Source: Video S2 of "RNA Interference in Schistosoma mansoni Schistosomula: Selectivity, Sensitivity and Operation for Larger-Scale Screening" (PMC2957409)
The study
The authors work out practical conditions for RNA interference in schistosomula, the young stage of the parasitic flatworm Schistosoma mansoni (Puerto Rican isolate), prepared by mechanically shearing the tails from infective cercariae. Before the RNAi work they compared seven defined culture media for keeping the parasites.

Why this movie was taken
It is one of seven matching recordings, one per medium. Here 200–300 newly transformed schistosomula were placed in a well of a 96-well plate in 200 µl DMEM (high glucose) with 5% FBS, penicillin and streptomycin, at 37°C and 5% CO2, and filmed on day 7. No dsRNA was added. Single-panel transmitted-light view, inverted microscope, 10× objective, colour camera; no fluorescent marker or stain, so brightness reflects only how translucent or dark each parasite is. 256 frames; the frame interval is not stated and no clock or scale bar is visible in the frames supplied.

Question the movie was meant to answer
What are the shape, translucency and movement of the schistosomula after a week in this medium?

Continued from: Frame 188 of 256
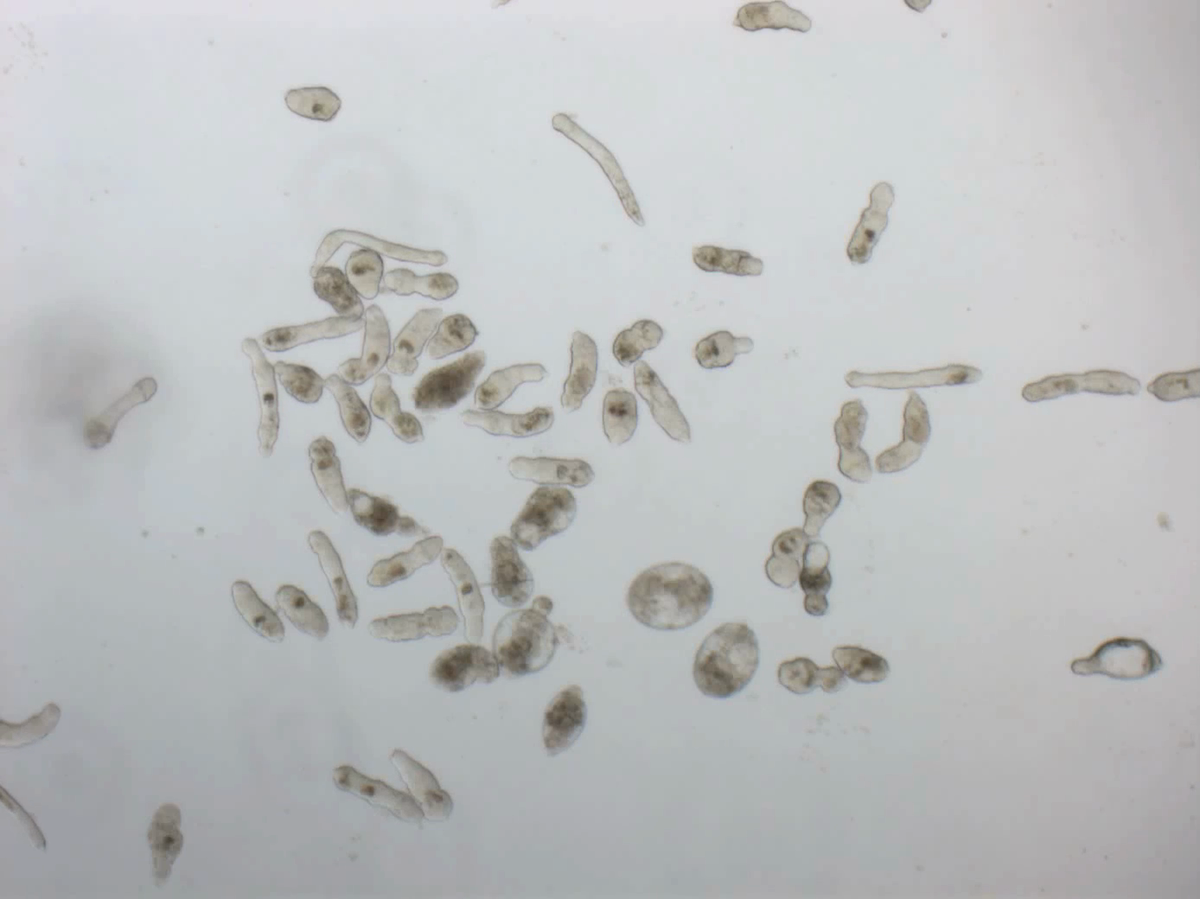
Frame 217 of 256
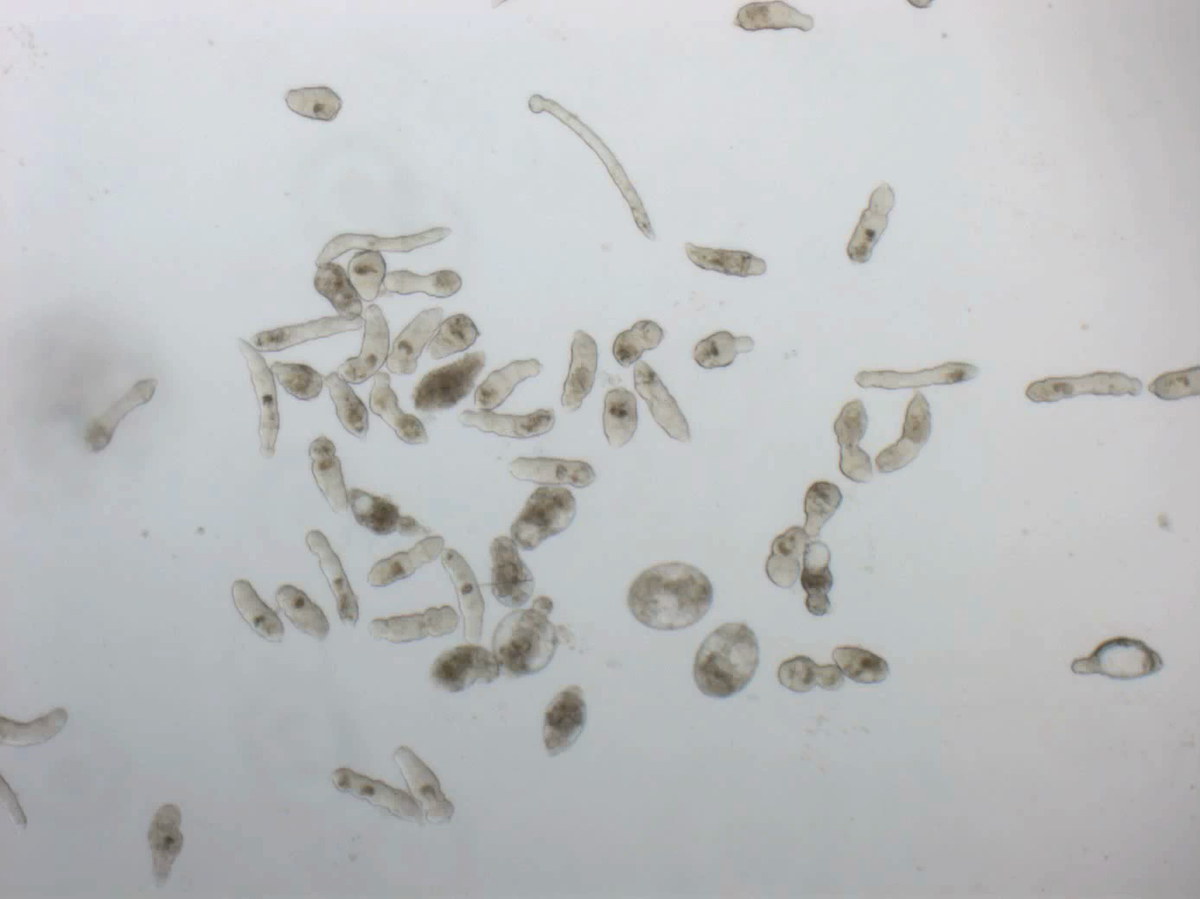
The schistosomula can switch from near rest to full extension in one quick burst. The thread-like worm beyond the cluster stays short and thick for the first half of the interval, then abruptly lengthens by at least a third and thins. Its leading end goes out as a point and then swells into a knob. The worm across the well showed the same sequence earlier, so circular muscle probably squeezes fluid forward and the tip then fills or relaxes. The sudden start suggests intermittent nervous drive.

That other worm now shortens by about a tenth, as longitudinal muscle gradually recovers length. Late on, the long worm at the top of the cluster narrows its blunt free end and swings it outward, while a compact, mottled worm nearby pushes out a pointed end. Mottling therefore still does not mean immobility.

The ballooned worms, the uniformly dark body and the isolated large-cavity worm remain without active movement.

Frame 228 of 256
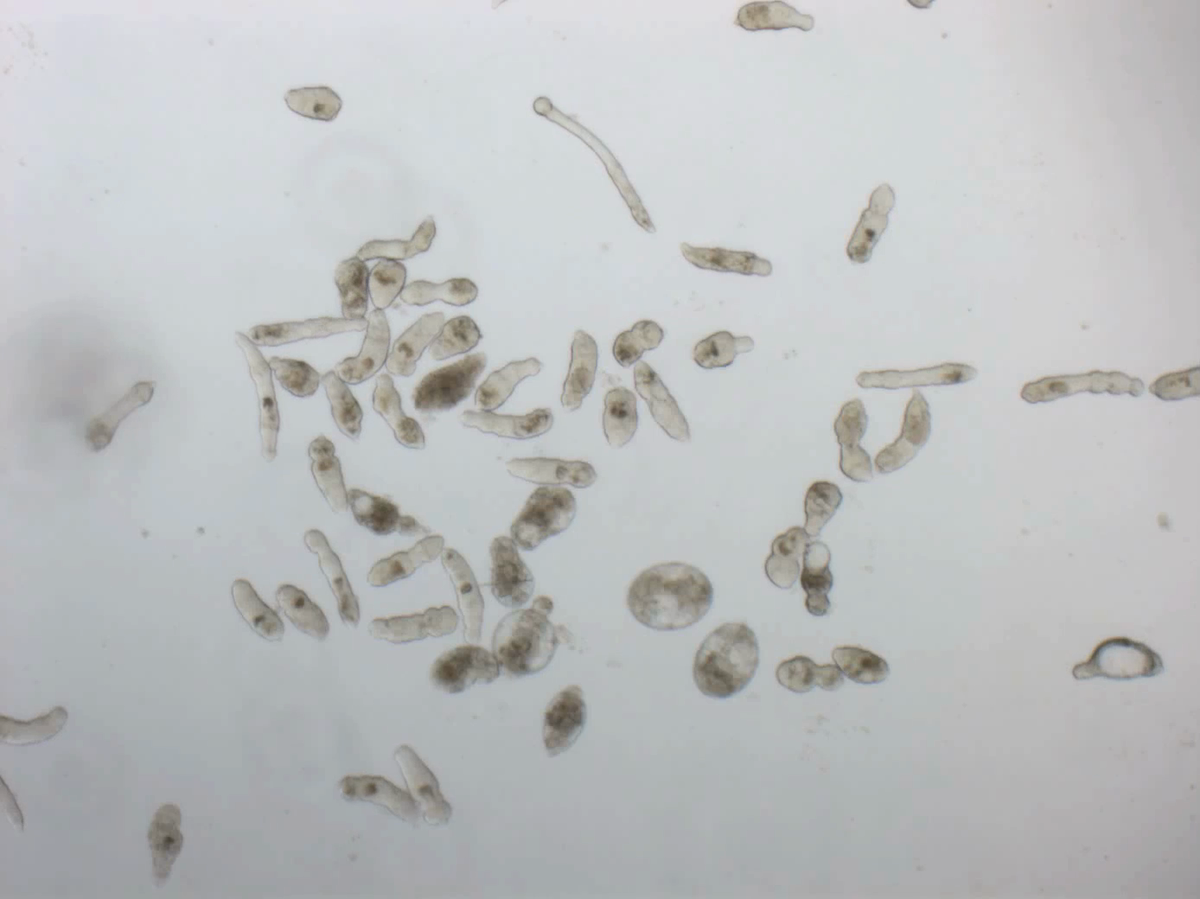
The worm at the top of the cluster reverses its recent reach: it loses roughly a third of its length and thickens, as expected when longitudinal muscle shortens a body of nearly constant volume. Its free end swings away from the cluster early and then draws in, while a dark patch becomes compact near the tip, probably gut contents gathered by shortening. Its other end retracts too, and the mottled, oval and waisted worms beside it shift in the same direction. Contact probably drags or pushes them, so their displacement alone is not evidence of their own muscle activity.

The thread-like worm keeps its knob and gives back only a little length, so relaxation from its burst is slow. Far below the cluster, one of a touching pair shortens and curves late on.

The large-cavity worm is alive: late in the interval its narrow end starts to bend away from the line of the body while the cavity-bearing part stays in place. Drift would move both together, so muscle at the neck is probably contracting, and my earlier reading of lost motility in this worm was wrong. Immobility over many frames therefore does not prove death. The ballooned worms and dark body show no active shape change.

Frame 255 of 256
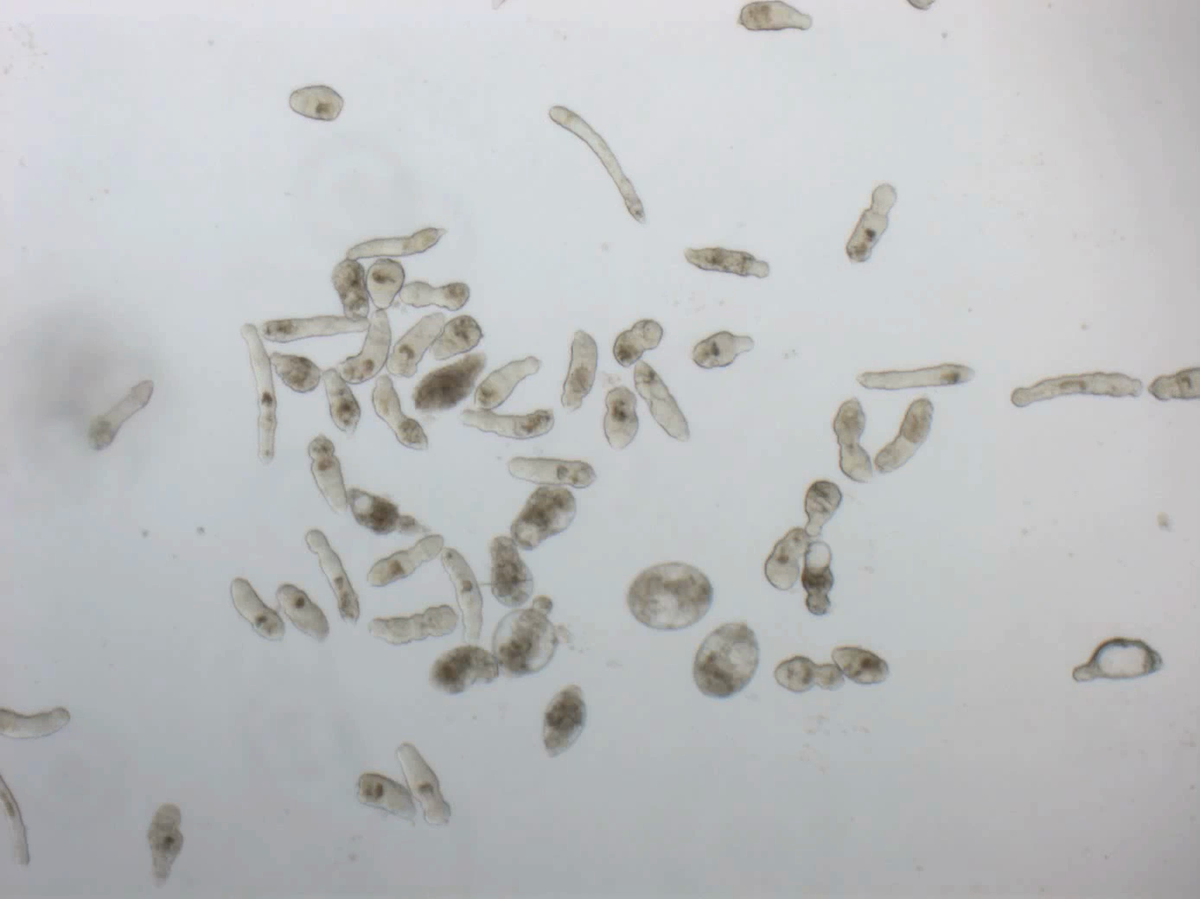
The schistosomula finish day 7 still able to change length in both directions. The thread-like worm steadily loses about a sixth of its length and thickens while its knob merges into a blunt end, so longitudinal muscle is probably gathering the body back after its burst. The worm at the top of the cluster stays short at first, then straightens and draws its tip to a point late on. One of the touching pair far below shortens into a stout oval, while a neighbour at the edge of view lengthens.

The farthest worm across the well pushes out its dark-patched end, and the patch spreads and fades again, supporting displaced gut contents.

The large-cavity worm completes its bend within the first few frames, tilting its narrow end by roughly 20 degrees, holds it, then begins to straighten. Its cavity changes outline with the movement. This slow bend and partial return show that neuromuscular function survives severe damage in this worm. The ballooned worms and dark body stay unchanged. This medium therefore leaves many worms translucent and motile after a week, but a minority swollen or degenerating.

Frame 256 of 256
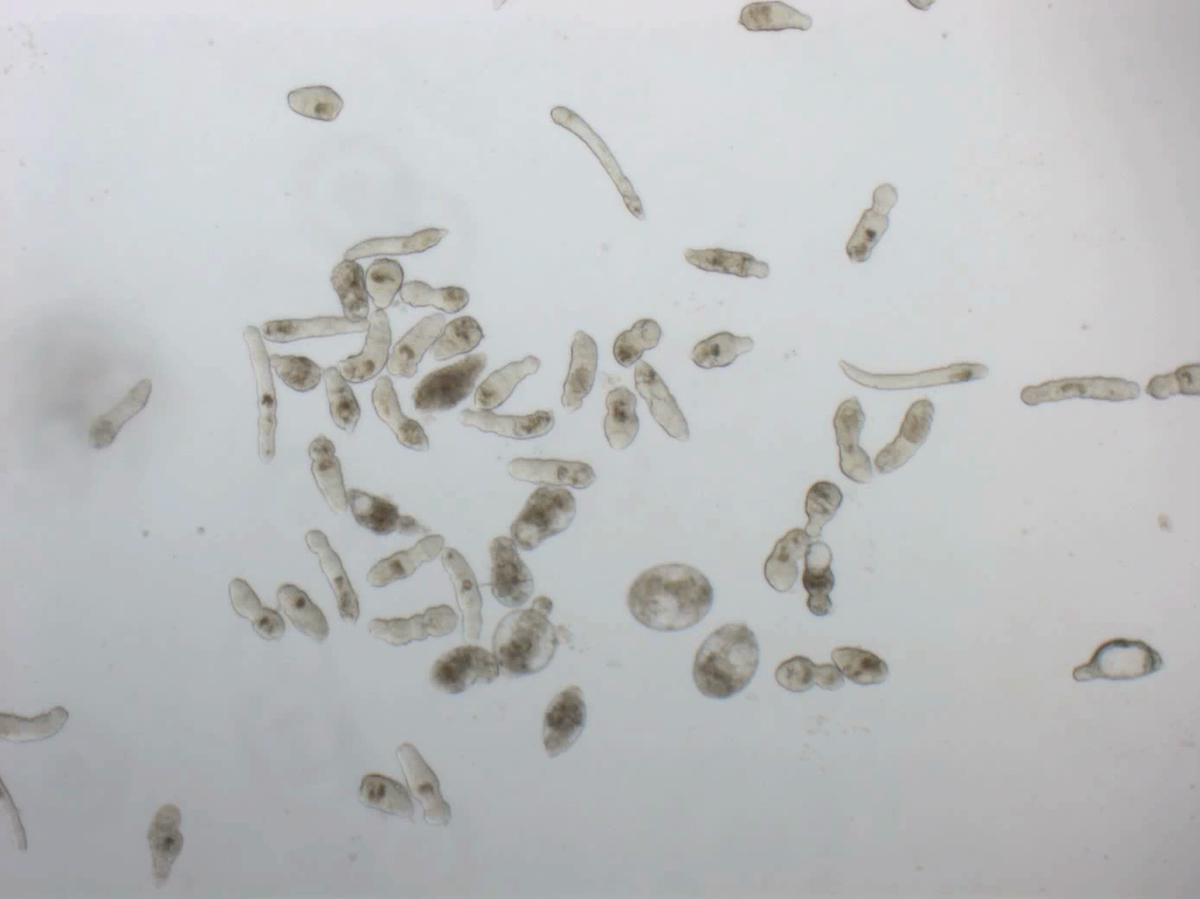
The worm across the well ends the movie extended again, nearly a third longer than one frame before. It is thinner as well as longer, and one end has swept out as a curved point. Circular muscle is probably squeezing the body, while one-sided longitudinal contraction bends the tip. The dark-patched end advances too, further weakening the idea that it is anchored.

Many unrelated worms change at once in this step, more than in any earlier single step. Since these worms have moved out of step until now, a longer pause before the last frame is more likely than a shared burst, so the speed of the extension cannot be judged. The farther neighbour shortens by roughly a tenth. At the lower edge of the cluster, a smooth worm that had barely moved is now pinched in near its dark-patched end, probably by local circular contraction, and the stout member of the touching pair rounds up a little more.

The large-cavity worm's outline shifts slightly. The ballooned worms and the dark body show no clear change, but one frame step adds little evidence about whether they are alive.

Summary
A schistosomulum moves by setting two muscle layers against each other around a solid-tissue body of nearly constant volume: circular muscle drives elongation, while longitudinal muscle shortens it (PMC3894222) and probably bends it when one side contracts. The frame interval is unknown, so times are frame numbers. From frames 1 to 67 the thread-like worm folded, then shortened by about a third and thickened, while the worm across the well shortened and re-extended. The thread-like worm lengthened by about two thirds from 67 to 85, then slowly shortened as its hook opened, while other worms worked single ends or waists. Extension bursts followed: the worm across the well lengthened by almost half after 156, and the thread-like worm by at least a third between 203 and 210, then partly shortened by 255. The worm across the well was extended again at 256, possibly after a gap in recording. Worms moved out of step, mostly in place. Ballooned and uniformly dark worms showed no active movement, whereas the large-cavity worm bent its narrow end from about 224 to 231 and then partly straightened.

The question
After a week in DMEM with 5% FBS, most schistosomula in view are translucent, with shapes from slender threads to short, waisted or oval bodies. Many bend and change length, but travel little. A minority are swollen and mottled or uniformly dark, with no active movement detected. Frames 1, 74, 156, 217 and 255 show this mixture, and frames 67–85, 156–175 and 203–210 show the strongest movement. The movie answers clearly for shape, translucency and the presence of movement. It answers only partly for health: speed cannot be calculated, stillness does not prove death, only part of the well is visible, and this movie has no day 0. In the matching Basch 169 recording more worms look slender and few look swollen, but one field per medium cannot show how reproducible that is.

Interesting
First, the large-cavity worm stayed almost still for over 200 frames, then bent its narrow end by roughly 20 degrees and partly straightened. Neuromuscular function can outlast severe damage, probably fluid imbalance. Confidence in the movement is high, because the rest of the body and the field stayed in place; the cause of the cavity is a guess. Longer timed filming with a viability dye, plus osmolarity changes, would test it.

Second, long worms rested, then extended abruptly, with a point that later became a knob. This may reflect intermittent nervous drive followed by tip filling. The sequence is fairly certain in two worms, but its cause is a guess. Timed high-speed imaging with drugs that block neuromuscular signalling could test it.

Third, the internal dark patch spread or gathered as some worms changed length. It may be gut contents displaced passively by body pressure, although in one worm the patch compacted with little length change, suggesting gut contraction or body rotation. Confidence is low. A fluorescent tracer fed to the worms, imaged in three dimensions, could separate these.

